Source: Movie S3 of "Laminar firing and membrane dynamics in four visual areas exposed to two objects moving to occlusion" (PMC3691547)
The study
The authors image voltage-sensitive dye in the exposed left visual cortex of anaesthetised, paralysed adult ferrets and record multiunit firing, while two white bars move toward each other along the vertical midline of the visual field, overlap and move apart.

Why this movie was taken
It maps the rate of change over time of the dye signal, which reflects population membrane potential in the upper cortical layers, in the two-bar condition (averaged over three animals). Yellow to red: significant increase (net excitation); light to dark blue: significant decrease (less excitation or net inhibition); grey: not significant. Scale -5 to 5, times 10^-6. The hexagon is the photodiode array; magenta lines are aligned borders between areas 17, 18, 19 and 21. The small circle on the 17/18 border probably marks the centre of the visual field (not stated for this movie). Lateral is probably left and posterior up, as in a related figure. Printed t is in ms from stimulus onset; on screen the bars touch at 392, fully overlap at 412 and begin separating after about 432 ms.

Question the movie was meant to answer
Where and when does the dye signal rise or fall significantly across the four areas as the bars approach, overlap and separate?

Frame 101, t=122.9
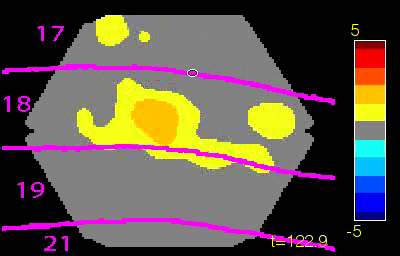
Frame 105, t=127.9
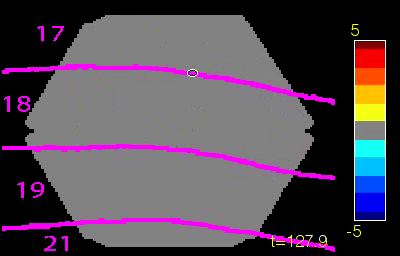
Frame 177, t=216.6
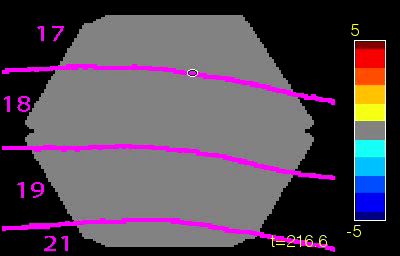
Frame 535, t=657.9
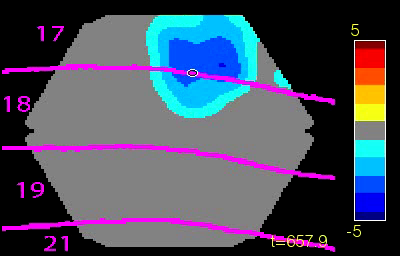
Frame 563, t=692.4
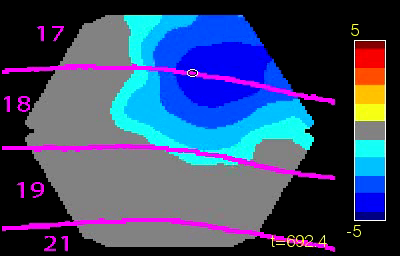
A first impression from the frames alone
Near-synchronous loss of depolarisation in four areas as the bars meet. Per my earlier notes (this interval is not in the contact sheets), a fall starts at the medial margin of area 18 near 342 ms. It occupies half of each area by about 411 to 419 ms and nearly the whole array by about 446 ms, peaks near 462 ms and ends by about 509 ms. The areas reach half coverage within about 8 ms of each other, against about 32 ms for the onset rise, and the fall reaches cortex far from the probable field centre. Only a local part of the visual scene changes, so inference favours a shared network switch: collapse of recurrent excitation, or inhibition recruited through inter-area axons. Allowing for cortical delay, the trigger probably precedes full overlap at 412 ms, which would suit anticipation or a path-dependent end of response. The same group reports that single bars reaching the centre are also followed by net inhibition (PMC5360108), so overlap may not be required. Temporal smoothing could move the apparent start earlier.

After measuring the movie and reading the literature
Four visual areas lose depolarisation as bars meet
About 460 ms after two moving bars appear, some 65 ms after they touch, the depolarisation of the upper layers falls within tens of milliseconds across four visual areas of ferret cortex, a real event that the source paper already reports and whose trigger this movie cannot settle.

As two bars approach and overlap, the dye signal falls in all four visual areas (4 of 4) of the three-animal average. Decoding Movie S3 confirms the first reader's numbers: a medial area-18 patch from 342 ms, half coverage of each area at 411-419 ms (7 ms spread, against 32 ms for the onset rise), near-complete coverage by 448 ms, steepest fall at 462 ms, end by 510 ms. It repeats in the one other movie that can test it: in the single animal of Movie S1, 99.7% of pixels drop between 445 and 495 ms.

Several checks went against a stronger reading. The tight synchrony is a property of averages: inside areas 17, 18 and 19 the fall takes 11-31 ms to cross, and in the single animal the areas' steepest falls span 460-490 ms. The medial-first order does not repeat; there the lateral third falls first. I also tried to date the trigger by matching fall to onset-rise lag. Movie S3 gives 375-394 ms, close to contact at 392 ms, but the single animal gives 324-332 ms, well before it. The trigger is therefore unresolved, and anticipation is neither supported nor excluded.

The printed controls partly answer the first reader's request. The two-bar dye signal is below the sum of single bars at 8 of 8 sites (Fig 4). Against each single bar the evidence is narrower: it holds at the 17/18 centre (Figs 5 and 6), where firing falls too, but not at the 19/21 centre. No whole-array single-bar rate map exists.

Cause and mechanism are untested. Less excitation cannot be told from more inhibition, nor horizontal from inter-area axons. In the single animal the lateral and medial thirds decline at 325-395 ms while the middle still gains, which suits inhibition trailing each bar, followed by a wider fall. Several contributions look likelier than one switch; smoothing probably advances the thresholded onset.

The source paper states the result directly: a decrease from 370 ms, reaching its minimum at 473 ms 'almost simultaneously over all four areas'. The nearest other paper opened, PMC5360108, reports near-simultaneous switches to net inhibition with single bars in 7/7 and 5/8 animals, so synchrony is not special to occlusion. What remains new is minor: Movie S3 starts earlier and in one zone rather than four, its minimum is about 11 ms earlier, and the increases the text assigns to it at 473-515 ms are not significant pixels. Interest is low.

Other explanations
1. Delayed inhibition trailing each mapped bar (the paper's second mechanism, 130-150 ms lag). For: in the single animal the lateral and medial thirds already lose signal from 325 to 395 ms (2.16 to 1.68; 2.63 to 2.04) while the middle third gains (2.02 to 2.16), as expected behind two converging bars; the first S3 patch is also peripheral. Against as sole cause: signal is below the single-bar sum at 8 of 8 sites (Fig 4). Contributor about 70%; sole cause about 15%.
2. Local horizontal inhibition between bars about 600 um apart (the paper's first mechanism). For: deepest rate on the central/medial 17/18 border. Against: reaches lateral cortex and area 19 in the same tens of ms. Contributor about 50%; sole cause about 10%.
3. Ordinary response end as the bars' area and edges shrink during overlap. For: MUA scales to a single bar at occlusion. Against: dye and MUA go below single bars at the 17/18 centre (460-500 ms), and decline begins before contact in both movies. Contributor about 35%.
4. Common-mode cardiac or optical artefact. For: array-wide, stimulus ECG-locked. Against: blank subtraction, condition-specific N=14 statistics, MUA fall at the centre (the only site with that check against single bars). Not directly testable. About 5% as main cause.
5. Smoothing/averaging makes onset early and synchrony too tight. For: implausibly early significant rises (11-20 ms) in 19/21; 30 ms spread and different spatial order in the single animal; Fig 2 used sigma = 20 frames (S3 filter not stated). About 75% for those features; cannot create the fall.

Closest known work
NEAREST: PMC3691547 (source, opened): same event, areas and near-simultaneity statement.
PMC5360108 (opened): same group, ferret, single bars. Net excitation switches to net inhibition 'almost simultaneously in areas 17/18 and 19/21' (7/7 animals for bars starting at the centre, 5/8 for bars from the periphery). Same: near-synchronous multi-area switch. Differs: single bars, per animal, mostly after the onset transient. So synchrony itself is not specific to occlusion.
Abstract only: PMC8490437 (wave collision, mouse S1), PMC5081194 (apparent motion suppression). PMC2742661 (Harvey 2009): not readable here.
Left as new: only small timing and onset differences between the movie and the paper's text.

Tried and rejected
Repeated frames: none. Synchrony within areas: fails in 3 of the 4 areas (17, 18, 19); 21 too small to judge. Tight synchrony in the single animal: fails, 30 ms spread. Medial-first order in the single animal: fails, lateral third is first. Trigger near contact by lag matching: 376-394 ms in S3, 324-332 ms in the single animal, so dropped. A single clean fall in the single animal: not quite, 53-67% of pixels were already falling slightly at 350-390 ms, then 16% at 410 ms, then 99% at 450 ms. First Movie S1 area decode included white background and was replaced. The 473-515 ms rebound in S3: no positive pixels, while the same measure finds the onset rise at about 100% coverage. Literature searches: nothing closer. Harvey 2009 could not be read.

